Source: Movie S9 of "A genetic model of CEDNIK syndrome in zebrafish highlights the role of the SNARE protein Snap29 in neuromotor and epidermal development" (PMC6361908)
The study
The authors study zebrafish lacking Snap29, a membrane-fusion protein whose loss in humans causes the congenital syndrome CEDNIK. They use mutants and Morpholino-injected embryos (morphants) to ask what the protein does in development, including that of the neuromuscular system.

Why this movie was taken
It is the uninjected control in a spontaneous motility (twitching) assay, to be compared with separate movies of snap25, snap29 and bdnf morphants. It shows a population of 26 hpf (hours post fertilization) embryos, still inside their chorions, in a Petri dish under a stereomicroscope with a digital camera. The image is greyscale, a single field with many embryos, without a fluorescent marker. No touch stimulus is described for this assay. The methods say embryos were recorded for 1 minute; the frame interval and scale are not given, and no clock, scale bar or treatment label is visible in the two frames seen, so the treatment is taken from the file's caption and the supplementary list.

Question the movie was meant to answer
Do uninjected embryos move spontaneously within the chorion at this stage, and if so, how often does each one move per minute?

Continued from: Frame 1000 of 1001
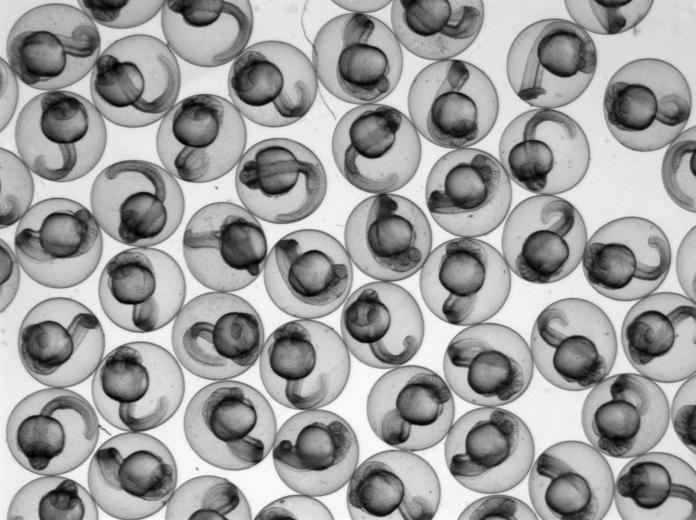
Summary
These approximately 26 hpf embryos twitch spontaneously throughout the recording. From other work, spinal pacemaker interneurons, coupled by gap junctions (PMC3525839), excite motor neurons, which release acetylcholine through SNARE-dependent vesicle fusion. Muscle on one flank shortens and the trunk coils. The movie shows only that movement, so the circuit is inferred.

Bouts are present from the first frames and continue to frame 1000, with no sustained rise or fall. They typically last 14–20 frames, about a second if the movie spans one minute, and one embryo's successive bouts usually start about 170 frames apart. One embryo, for example, coils by 671–675 and holds an extended pose from about 681. Most bouts leave the body in a new position, probably because it pushes against chorion and fluid; fewer than one in ten return it almost to its former posture (665–681, 909–925). Some bouts contain two bends (263–275, 341–357, 743–763). Starts sometimes bunch (249–263, 895–909), but no more than independent embryos would by chance.

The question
The movie answers the first part clearly: these embryos, reported to be uninjected, move spontaneously within the chorion, and all 42 lying wholly in view do so. Frames 73–89, 373–389, 665–681 and 737–767 show this well, with no visible stimulus.

For the second part, the 42 embryos start about 190 bouts: 4.5 each on average, median 4, range 2 to 9. This is a rate per minute if the 1,001 frames span the stated minute, which the movie cannot confirm. A double bend counts as one bout here, and counting it as two would raise the figure. Counted in the same automated way, the snap25 and snap29 morphant movies, also 1,001 frames long, show more bouts per embryo, roughly 6 and 9. That is one movie each, not a controlled comparison.

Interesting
First, some bouts have two bends. In two embryos the tail lies on one side of the yolk and then on the other (263–275, 405–413), as expected of double coils, which other work ties to new glutamatergic inputs (PMC4179717). Another embryo swings its tail twice to the same side (743–763). I am confident of repeated contraction, only moderately of alternation, since bodies roll; motor-neuron calcium imaging, or blocking glutamate or glycine receptors, would test it.

Second, embryos seem to differ consistently. Those that fire often in the first half also do so in the second (correlation 0.7), and one in the upper right fires only twice, near 461 and 801. This could mean different developmental stage or excitability; longer recordings of individually staged siblings would help. Each embryo also rarely starts again within 40 frames, as a burst generator that needs recovery would behave.

Third, twitches do not seem contagious. Touching embryos start within 16 frames of each other about as often as chance predicts (60 pairings against 57), and triggering of about a tenth of bouts by neighbours would probably have shown. Yet at least two chorions shift by some 7–9% of their diameter, one of them around its embryo's bout (417–437), so force does reach the surroundings. Comparing isolated with touching embryos would settle whether weaker coupling exists.

